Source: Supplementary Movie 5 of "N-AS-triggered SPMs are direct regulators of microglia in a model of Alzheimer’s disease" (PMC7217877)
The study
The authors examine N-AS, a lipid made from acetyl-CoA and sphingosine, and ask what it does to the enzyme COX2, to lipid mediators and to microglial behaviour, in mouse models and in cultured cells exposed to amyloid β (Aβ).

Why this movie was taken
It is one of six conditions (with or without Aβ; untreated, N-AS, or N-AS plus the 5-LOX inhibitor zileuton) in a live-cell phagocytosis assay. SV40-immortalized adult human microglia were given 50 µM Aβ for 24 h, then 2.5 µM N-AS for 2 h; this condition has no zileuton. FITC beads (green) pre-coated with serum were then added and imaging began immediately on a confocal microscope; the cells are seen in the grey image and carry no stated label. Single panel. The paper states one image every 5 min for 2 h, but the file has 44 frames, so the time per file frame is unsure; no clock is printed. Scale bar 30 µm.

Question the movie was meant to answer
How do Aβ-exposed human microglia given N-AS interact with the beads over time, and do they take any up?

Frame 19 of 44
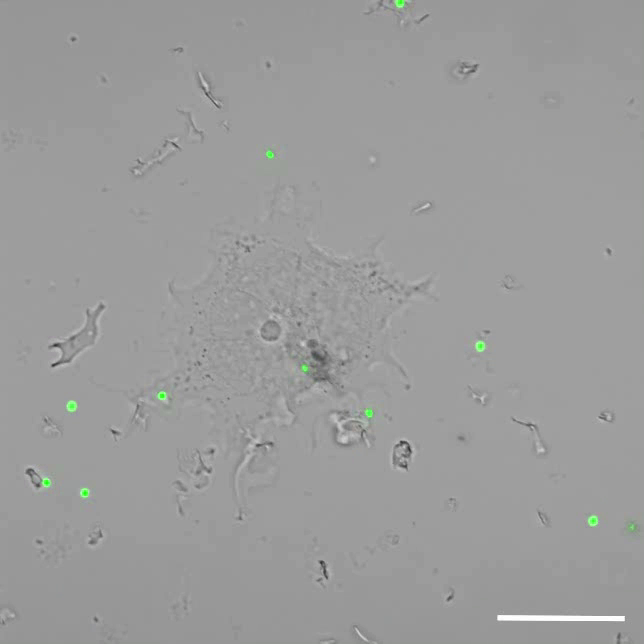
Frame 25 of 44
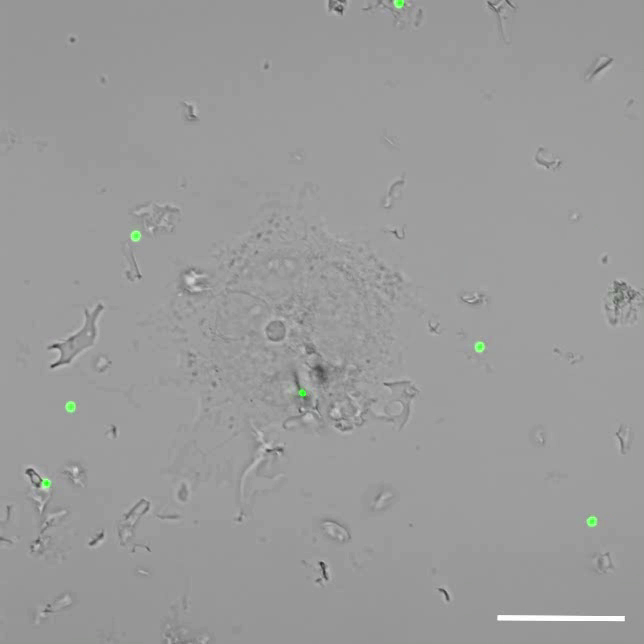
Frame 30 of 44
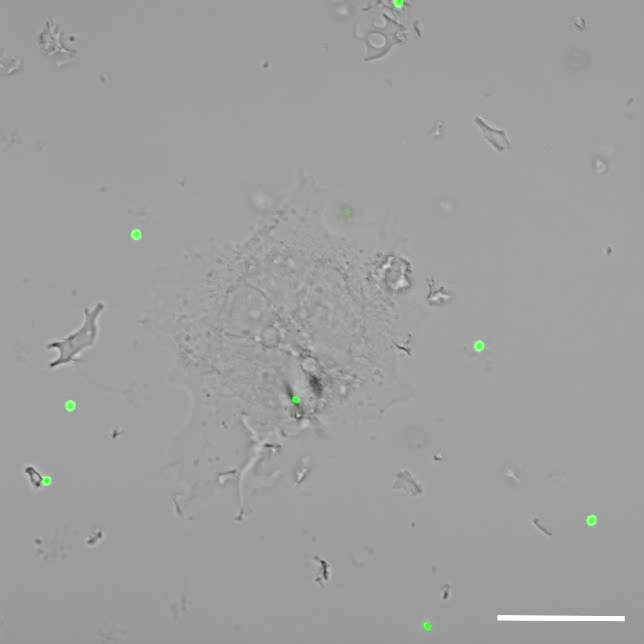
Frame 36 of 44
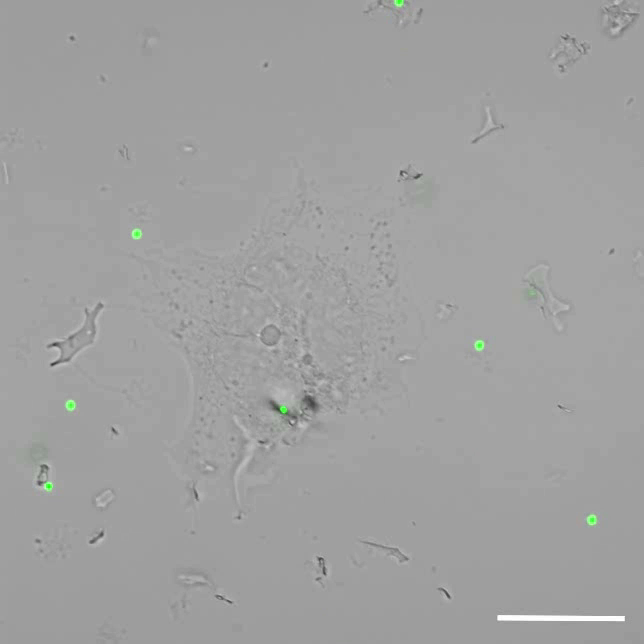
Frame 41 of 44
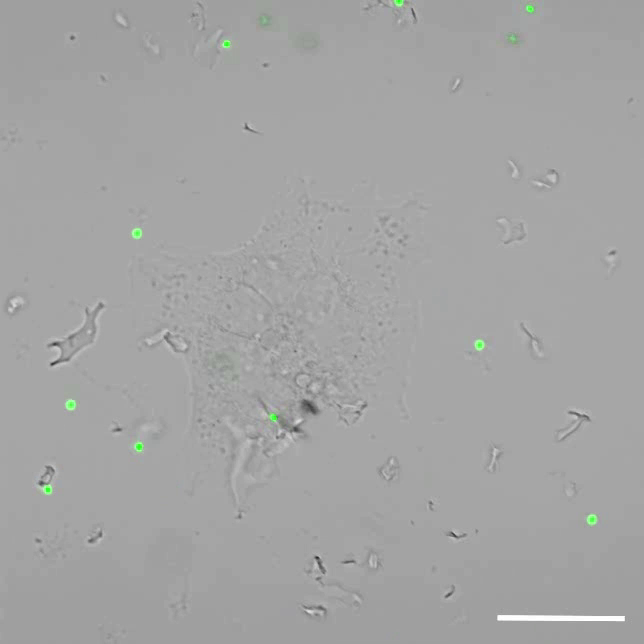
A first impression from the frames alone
Bead, dark streak and dark body may all border one pale compartment that shrinks late. The notes treat the streak and the dark body as separate structures. From about frame 24 they flank a pale oval several micrometres long, with the bead at its outer end. The oval is clearest in frames 34-37. In frames 39-41 it is small or absent, just as the bead separates from the dark body. One inference is that the dark bars are the optical edges of a single raised bulge, such as a spacious phagosome, macropinosome or membrane pocket, with the bead at its wall. Shrinkage of that pocket would explain why the streak and dark body first moved together and then parted. A non-cellular explanation is refraction by a thick ridge or by trapped debris.

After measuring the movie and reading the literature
Pale patch beside bead is probably optical
In the one cell filmed, a pale patch beside a held bead is really there for 15 frames, but a single shrinking compartment bordered by both the bead's dark streak and a nearby dark body is not shown, and light bent by a ridge or trapped debris is the likelier, untested, explanation.

What cannot be tested comes first: the movie is one transmitted-light plane without membrane or fluid dye, so the cause of the pale patch is inferred. It is one event in one cell.

The cell holds a bead near its lower edge. A dark streak runs through the bead, and a compact dark body lies a few micrometres away. The first reader suggested that both border one pale pocket which later shrinks.

The patch is real. It exceeds the 95th percentile of the same search at random cell positions in 15 of 15 frames 24-38, and in none of frames 39-44. Its area peaks near 21 µm2 in frames 36-37.

The shared compartment is not supported. Patch brightness follows streak darkness over frames 22-44 (rho 0.87) and not the dark body, which is no weaker after the patch has gone. The patch stays 3.1-4.6 µm from the bead but 3.0-7.5 µm from the dark body, although the search window partly constrains these distances. Bead and dark body were already separating while the patch grew, drew closer (5.7 µm) as it vanished, then parted to 11 µm.

Several results go the other way. Inside frames 24-38 the patch's frame-to-frame changes follow the streak no better than the dark body (rho 0.21 and 0.39, neither significant). Its area follows the gap between the flanks (rho 0.78), as a pocket would, though a wider gap also leaves more room for a bright area. Pale changes go with gap changes (rho 0.52). The rim test was inconclusive, although Movie 2's true vacuoles have obvious closed rims.

As the patch fades, the streak narrows from about 1.9 to 0.95 µm. Its brighter side changes: towards the dark body in 16 of 17 frames 22-38, away from it in 5 of 5 frames 40-44. Stationary beads show no focus change. I infer that a tilted ridge, or a flake carrying the bead, settled flat. A pocket beside the streak alone remains possible.

The triplet was seen in 0 of 5 other movies, by eye in sampled frames. The source paper reports bead times and counts. Its Supplementary Fig. 6e shows this field with the dark body in 4 of 4 panels, and its "0 min" panel resembles the movie's end, which matters for timing uptake from this file.

Macropinosome shrinkage and surface-connected pockets are known from labelled cells, so nothing new about process is left here.

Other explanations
1. One shared pocket or spacious phagosome edged by streak and dark body, shrinking late: about 12%. For: area grows with the gap between flanks (f24-38 rho 0.78); pale changes go with gap changes (rho 0.52); lost within 1-2 frames. Against: edges of a shrinking pocket should stay close, yet they go to 11 µm; the dark body is unchanged when the pocket goes.

2. A vacuole, pocket or bulge beside the streak only: about 22%. For: steady distance to bead. Against: no clear rim; the streak changes its bright side as the patch fades. Rim closure for both pocket readings: 0.67-0.88 in 9 frames, above the random 95th percentile (0.75-1.00) in only 2 of 9 (f28, f33; f30 equals it), open at upper left. Movie 2 vacuoles 0.96-1.00, with a larger search radius.

3. Unrelated debris passing or lying over the cell: about 5%. Drifting debris is common, but 15 frames beside the bead is long.

4. Change of microscope focus: about 2%; no change in stationary beads.

5. Compression noise or duplicates: about 1%; 15 of 15 frames exceed the in-cell null.

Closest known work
Nearest opened: PMC9203271 (passages): dextran-filled macropinosomes shrink by ion efflux. Same: a shrinking fluid vacuole is known. Differs: dye-filled, measured volume, no bead at a wall.
PMC4813320 (opened, passages): macrophages form surface-connected, convoluted, dynamic pockets around aggregated LDL. Same: open pockets around debris are known. Differs: membrane label, 3D-SIM and FIB-SEM; other cargo.
PMC12997214 (search result only): microglial extracellular digestion of Aβ aggregates.
PMC9630563 (search result only): review of macropinosome resolution.
PMC7217877: the source.
Left as new: only the appearance of one bead-streak-pale patch in one cell; no new process.

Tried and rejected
Scripts failed in checks (missing module) and 17, 18 (coding errors) and were redone. Rim closure was run twice (27, 33): the first optimised the control's position only; the fair version is inconclusive because random cell positions often score as high. The dark-body tracker is unreliable before about f17 (jumps at f15), so gaps use f19-44. The focus printout of a check was cut at f34 and continued in a check. Correlations are on serial frames of one cell, over several windows and without correction; p values are descriptive.

